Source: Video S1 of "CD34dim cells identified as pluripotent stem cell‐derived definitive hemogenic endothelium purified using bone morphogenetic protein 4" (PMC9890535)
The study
The authors differentiate human embryonic stem cell lines (CHA52, H1, H9) through mesoderm, using CHIR99021, VEGF and BMP4 for 3 days, into hemogenic endothelium (HE), an endothelium studied as a source of blood cells. They select CD34+ cells with magnetic beads on Day 5, culture them on and test what cell types they can form.

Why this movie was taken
It follows CD34-sorted HE cultures live at an early stage. The blood-directed culture uses serum-free APEL 2 medium with BMP4, SCF, VEGF, Flt3 ligand, TPO and EPO. It is a single panel of unstained, label-free transmitted-light images in greyscale, with no fluorescent marker. The paper describes adherent HE cells as rod-like. Which cell line is shown, the exact culture day and the frame interval are not stated; no clock is printed. There are 172 frames. The printed scale bar is 250 µm.

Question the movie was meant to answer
How do the cells in an early HE culture behave over time, and do their shape, attachment or number change?

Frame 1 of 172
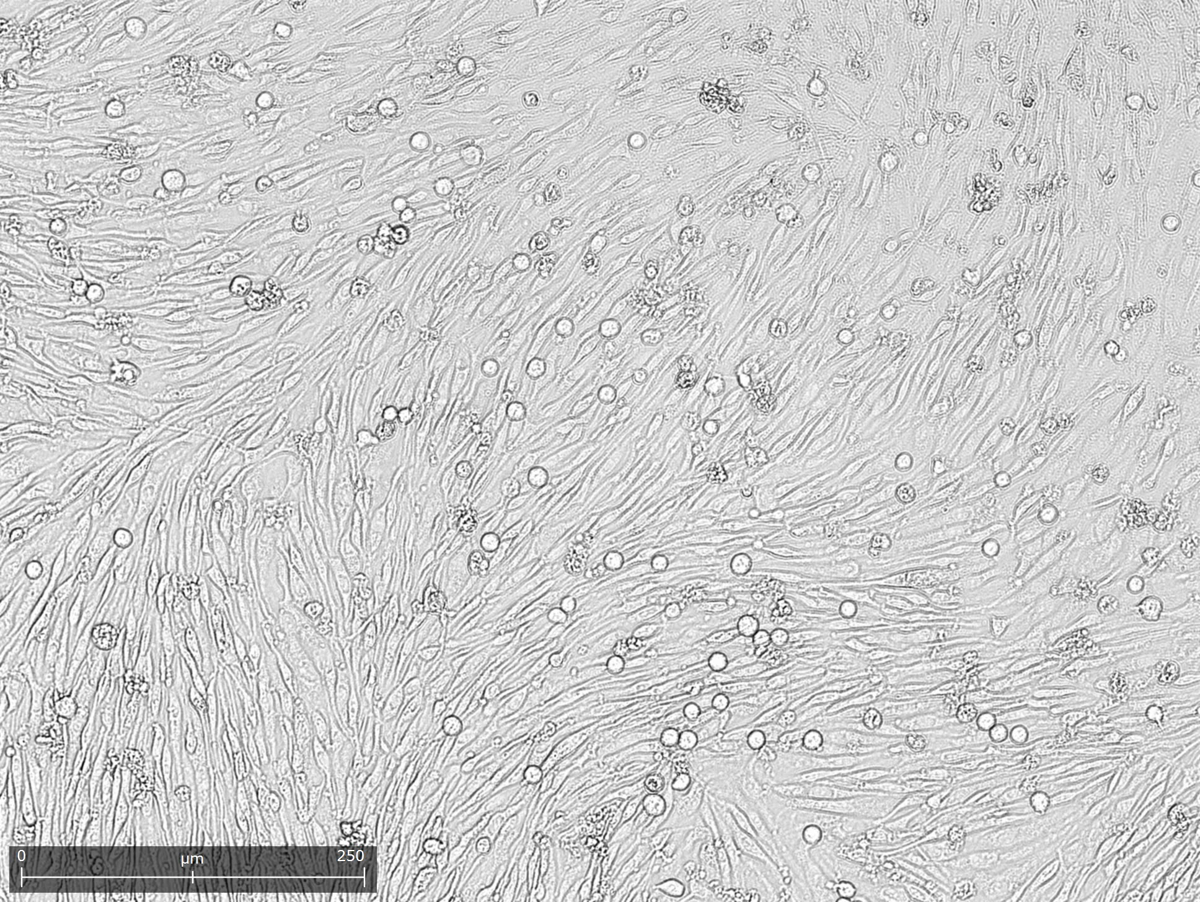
Hemogenic endothelium is a transient endothelium that can make blood. In embryos and other cultures, some of its cells switch on RUNX1, loosen their junctions and matrix contacts, round up and detach as blood progenitors, the endothelial-to-hematopoietic transition. Here VEGF and BMP4 should support the endothelial and mesodermal side, while SCF, Flt3 ligand, TPO and EPO favour survival and growth of any blood cells released. The movie asks whether these CD34-selected cells stay attached, change shape, divide or let go.

The culture begins as a nearly continuous adherent layer. Its rod- or spindle-shaped cells lie side by side in streams that curve and meet at different angles, an order that crowded, elongated cells typically reach by aligning with their neighbours. They do not form the cobblestone sheet of many mature endothelia, though shape alone cannot assign identity.

Scattered over this layer are smooth, refractile round cells roughly 10–15 µm across, single, paired or in small groups. They could be emerging blood cells, adherent cells rounded for mitosis, or loosely attached or dying cells. Granular, irregular bodies and clumps among them are probably dying cells and their fragments. Following whether round cells divide, respread, drift or break up should separate these possibilities.

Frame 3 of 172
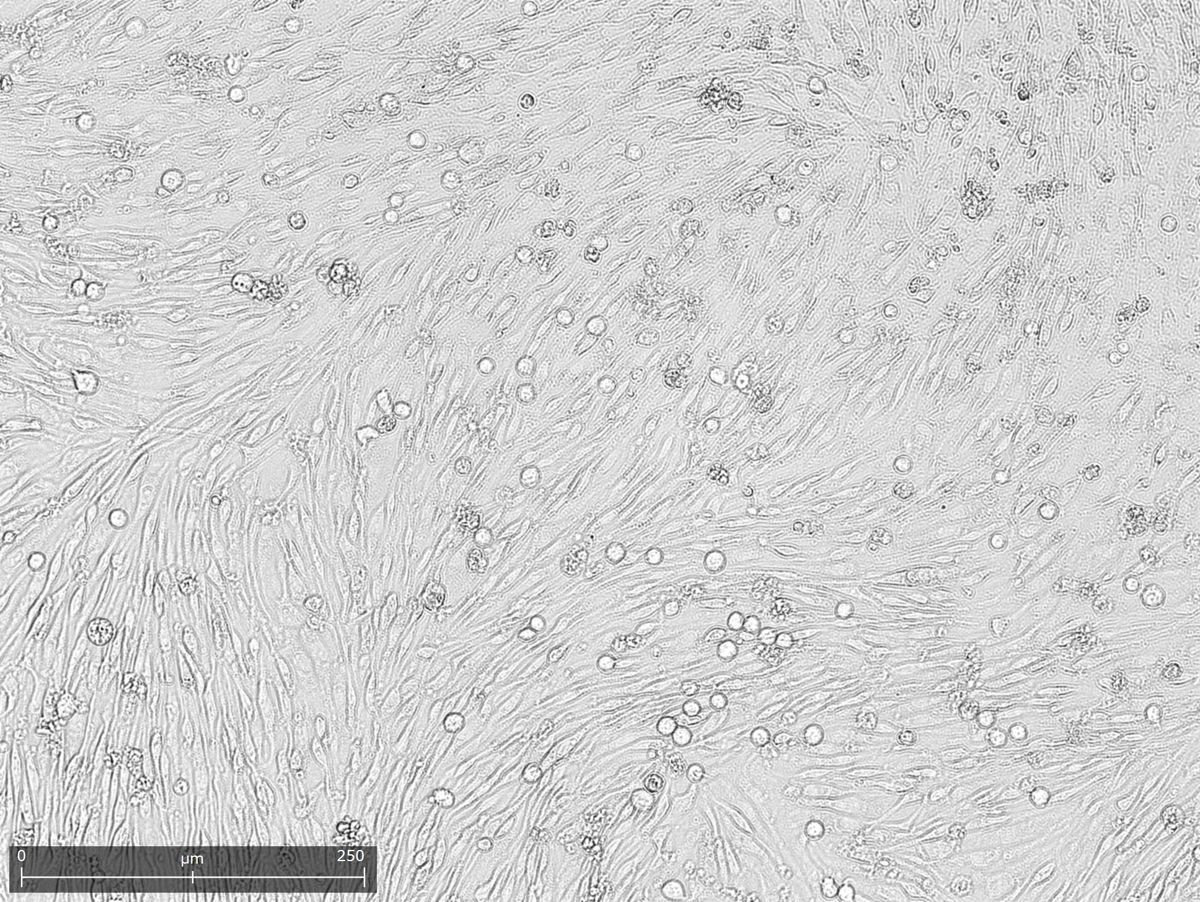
At least some of the round cells are alive and remodelling their cortex, which weakens the idea that they are all dying or in mitosis. On the left side of the layer, a blebbed, irregular cell first becomes smoother and rounder, then draws out a pointed corner, ending about 30 µm from where it began. In a small cluster nearby, one of two round cells stretches into a pear shape while its partner stays spherical. Actin-driven, weakly adhesive crawling would explain this. It is common in blood cells, but shape cannot prove that identity.

Other smooth cells shift by different amounts in different directions while many barely move, so a uniform drift of the field cannot explain it, though local fluid motion could move loose cells. A granular clump travels roughly 40 µm as a group, perhaps carried by attached cells.

The spindle cells keep their streams and attachments. Their fainter outlines probably reflect focus, not thinning. No clear release from the layer or division is visible yet.

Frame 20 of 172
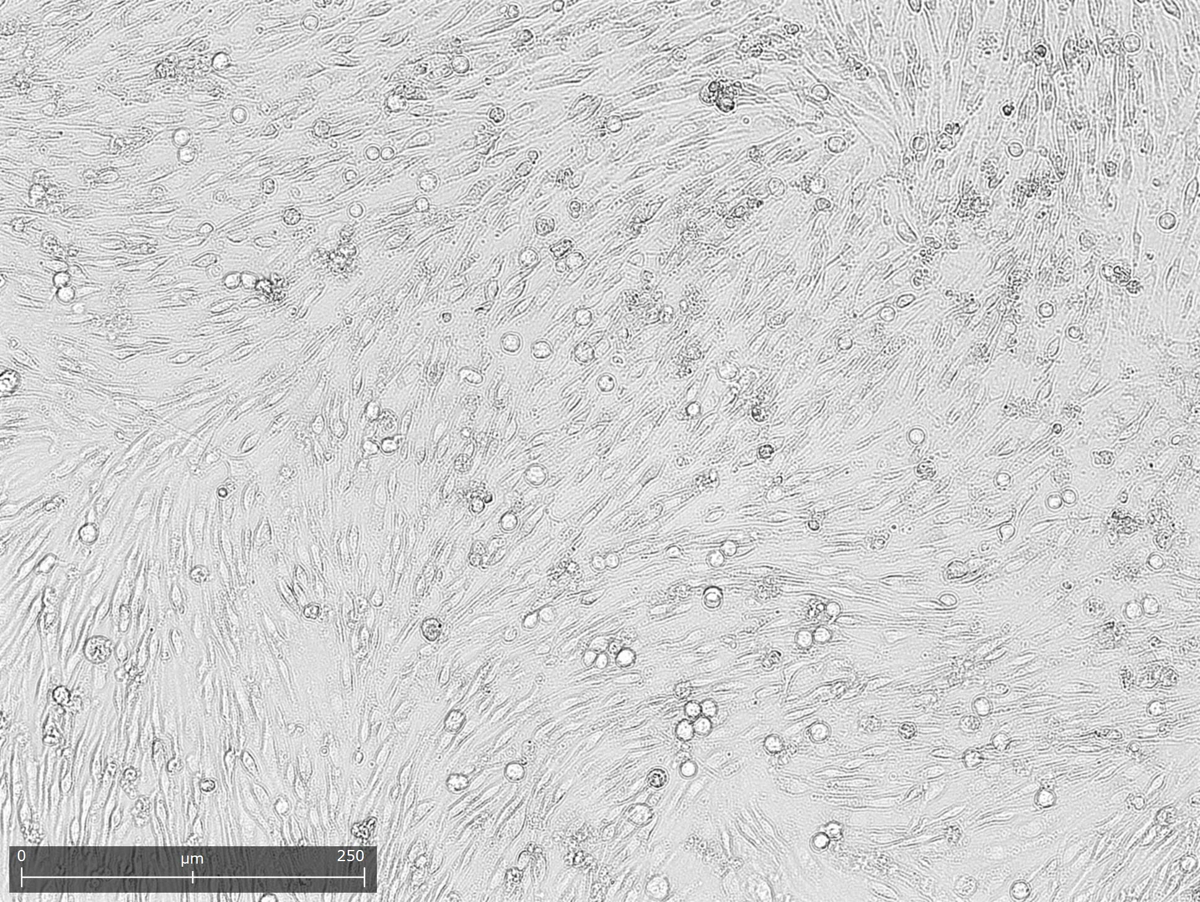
At least one round cell divides, so this population is probably proliferating as well as moving. Toward the upper left of the layer, a smooth single cell stays round for most of the interval, then gives way between neighbouring views to two smaller, touching round cells that are still paired at the end. It was rounded long before it split and drifted as it went, which fits a loosely attached dividing cell better than a spindle cell rounding for mitosis. Two cells meeting cannot be fully excluded, and respreading daughters would weaken this reading. SCF, TPO and EPO can support division of blood progenitors, but the images do not show lineage.

The round cells also regroup: a chain in the lower centre breaks up, while four cells gather nearby. The pointed cell at the left edge becomes rounder, then travels about 50 µm within two frames while its outline turns spiky. Protrusions during the fast move favour intermittent, actin-driven crawling over passive drift. Some granular clumps loosen, as expected of dying cells and fragments. The spindle layer keeps its streams, with no clear detachment.

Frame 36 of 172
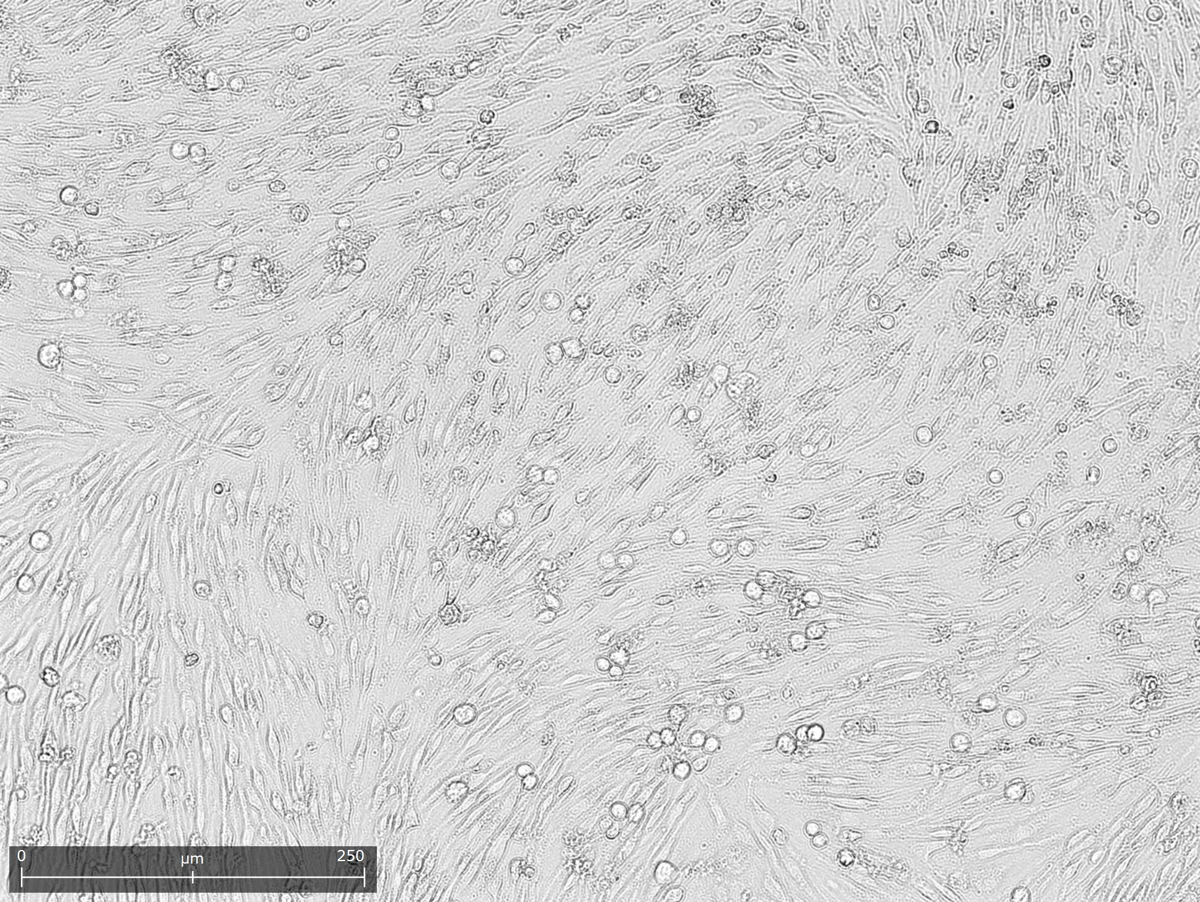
The round population is growing mainly by its own division, and several cells divide close together in time. Just below the centre, a large round cell is replaced by two smaller touching ones. In the next view, two members of the four-cell group in the lower centre each become a smaller pair, so the group is suddenly six with no round neighbour missing. Shortly afterwards a round cell to their right and a large one below them do the same. One-step gains beside neighbours that barely move are hard to explain by fluid or arrivals. The daughters do not respread into spindles, which strengthens the view that weakly adherent round cells are cycling. This fits blood progenitors responding to SCF and TPO, but shape cannot establish that.

The six-cell group then loosens into separate pairs, probably sisters, so contacts between groups are weak while sisters stay together. At the left edge, a round cell turns angular midway and is round again by the end, consistent with cortical remodelling during crawling.

Granular clumps persist, and one dark upper clump becomes looser, probably through continued breakdown. The spindle streams hold, with no clear release of round cells from them.

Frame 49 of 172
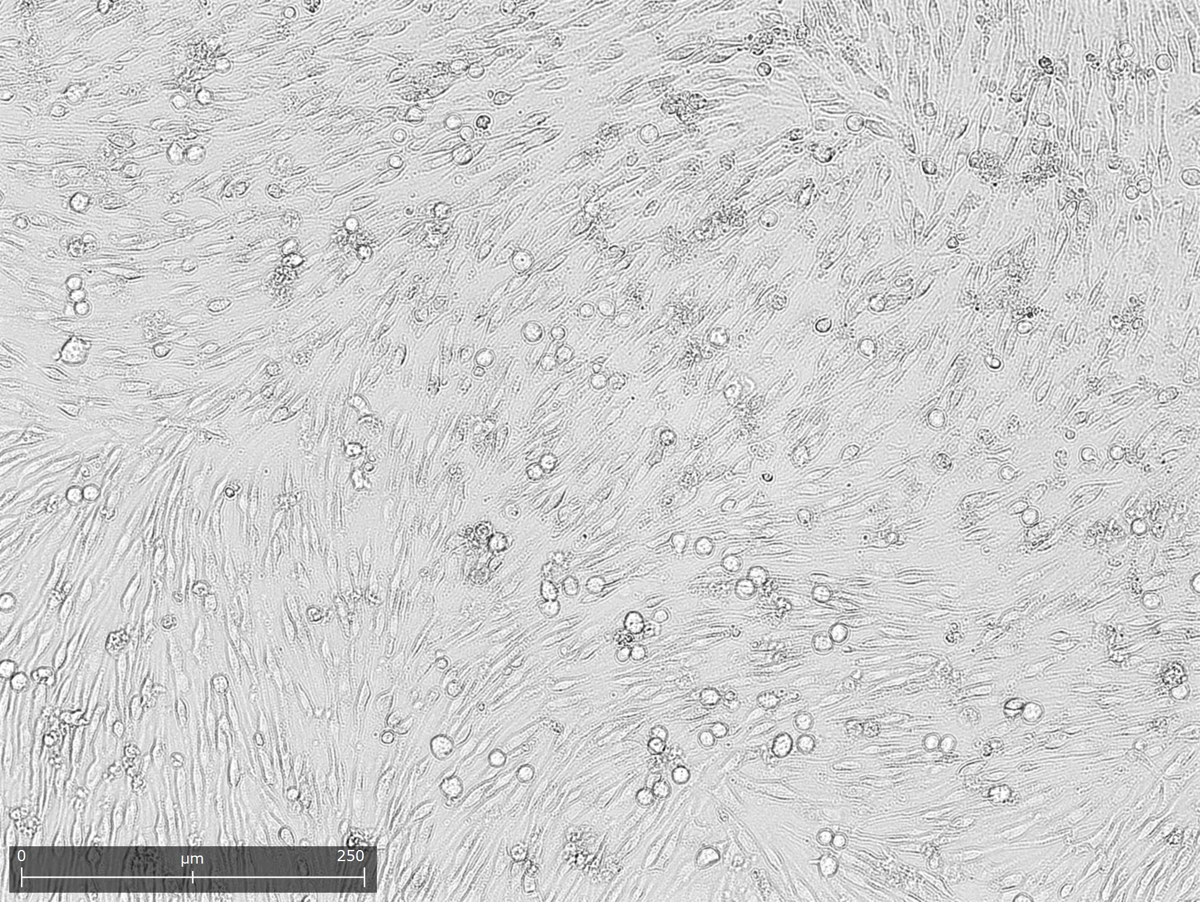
The round population keeps expanding, probably mainly by its own division. Near the left edge, one large round cell is replaced early by two touching smaller cells, which stay paired and round while the pair moves on by about 25 µm. In the lower right, another stays single and large until the very last frame, then gives way to a similar pair. Chance meetings remain possible, but repeated one-to-two changes without respreading favour weakly adherent, cycling cells over spindle cells rounding for mitosis. A looser group above the centre also gains about two cells, at least partly through a similar pairing.

Left of centre, neighbouring cells alternate between pear-shaped, angular and compact, as expected of actin-driven crawling. Nearby, a round cell stays against a granular clump and changes sides while a second granular body joins it. This may be adhesion to dying material or early phagocytic behaviour, but no engulfment is visible. The large left-edge cell becomes irregular and bleb-like, so motility or early death are both possible. The spindle streams persist, with no clear release from them.

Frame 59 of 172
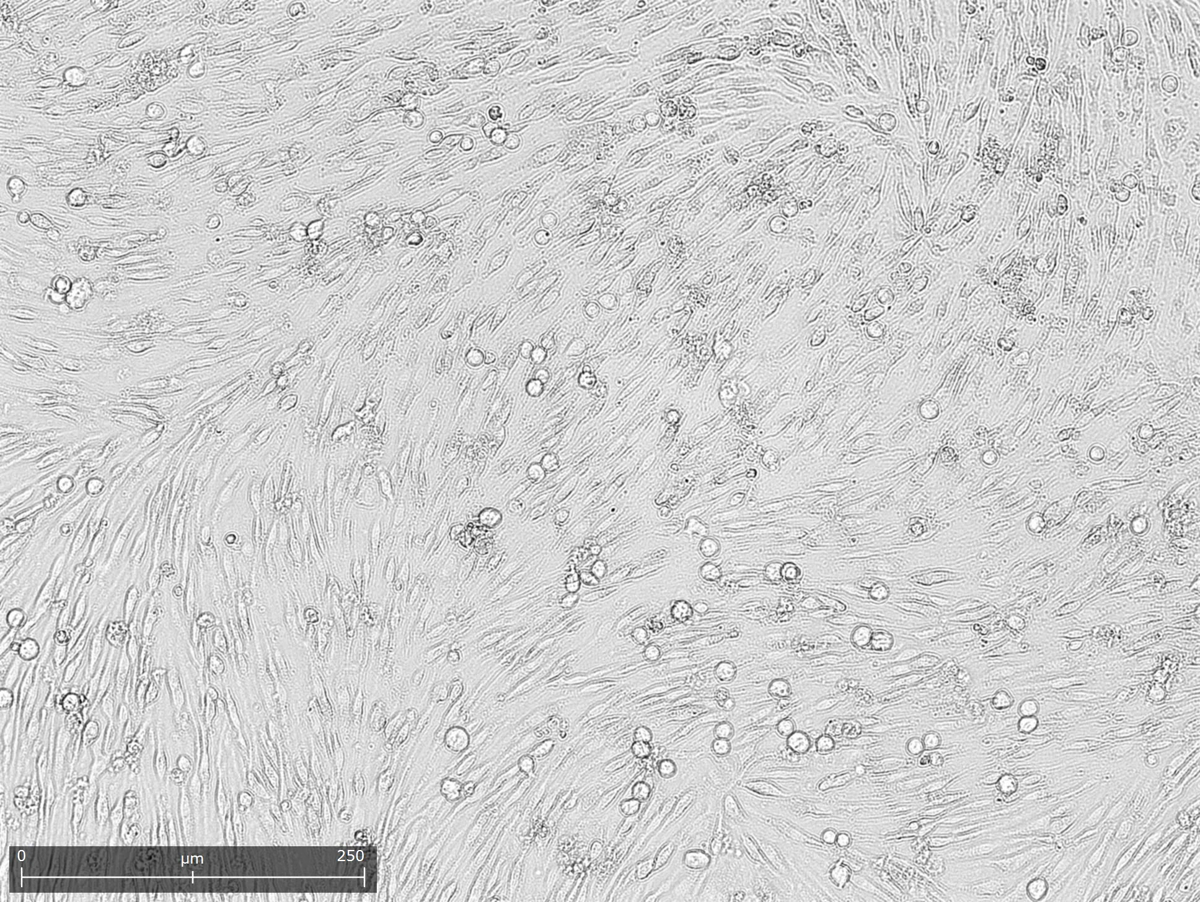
The weakly attached round cells are still dividing, and one now provides the clearest evidence so far. Above the centre, a large round cell elongates, shows a line across its middle, then becomes two smaller touching cells. This sequence fits cytokinesis better than a chance meeting. The daughters stay round and move away together, then become fainter, perhaps because they rise out of focus. Later, the largest member of the loose group just below them is likewise replaced by two smaller cells between neighbouring views. At the left, members of another close pair move apart, as expected if contacts between such cells are temporary.

The large bleb-like cell near the left edge travels about 30 µm, most of it early, to join a neighbouring round trio and then stays against it. That weakens the early-death reading, although its outline remains bumpy and passive transport is possible. Left of centre, other cells become angular and drawn out, consistent with continued actin-driven crawling.

A round cell keeps its hold on a granular clump that looks more compact by the end. Adhesion, loss of fragments or clearance could explain this, but uptake is not visible. The spindle layer stays attached and aligned, with no clear release.

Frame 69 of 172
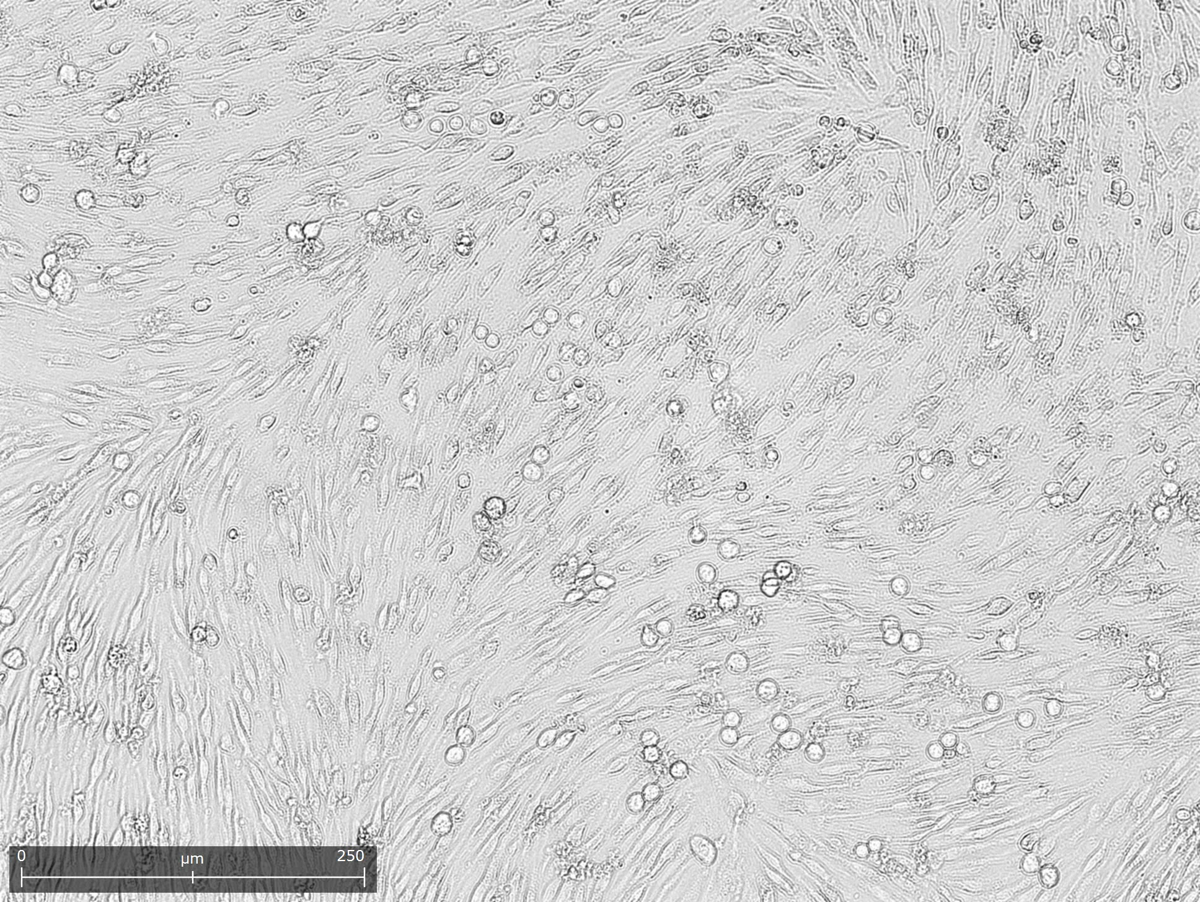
Three more large round cells divide, so growth within this population continues in separate places. Below and left of the centre, the largest isolated round cell stays single for half the interval, then gives way to two smaller touching cells. Above the centre, a single cell at the edge of a loose group elongates and does the same a little earlier. Right of centre, the large member of a dark-rimmed trio against a granular clump becomes oblong late on, and four overlapping outlines follow, so it probably divides too. The daughters stay round, as expected if weak adhesion persists through the cell cycle.

Left of centre, irregular cells put out several pointed projections, one becoming briefly star-shaped, a stronger sign of active protrusion than passive drift. A compact cluster beside a granular body opens into several lens-shaped cells still in contact, so cell-cell adhesion and shape change can coexist.

The granular clump held by a round cell resolves into rounder bodies. Compaction, dispersal or debris-laden phagocytes could explain this; engulfment is still unseen. The spindle layer remains attached, with no clear release.

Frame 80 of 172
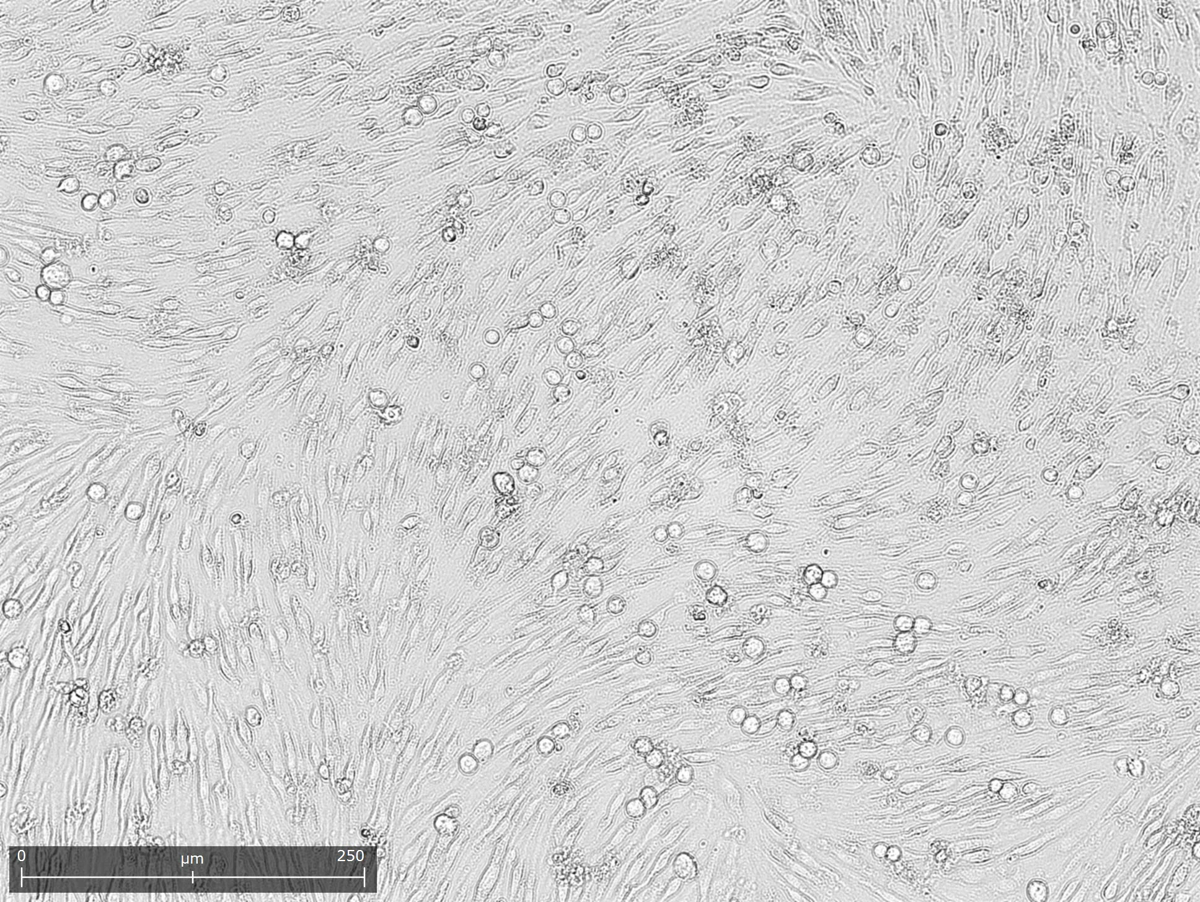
The round population adds another well-resolved division, so its growth still appears to come at least partly from its own cell cycle. Just below the centre, one cell stays single and round for over half the interval, then is replaced between neighbouring views by two smaller touching cells. The sisters turn from end-to-end to side-by-side and stay round, while a nearby cell remains single. To their lower right, the dark-rimmed cells crowded against a granular clump start as an overlapping stack and unfold into a clear trio as they shift about 30 µm. This is rearrangement, not growth, and shows that these cells can climb over one another and over debris.

The lens-shaped cells left of that trio round up again and spread into a looser set, so their elongation was a reversible motile or adhesive state rather than lasting spreading into spindles. A larger dark-rimmed cell still holding granular material becomes oval and shifts upward, leaving another granular body behind, which suggests selective attachment but shows no uptake.

The spindle layer keeps its alignment, and no round cell can be traced leaving it.

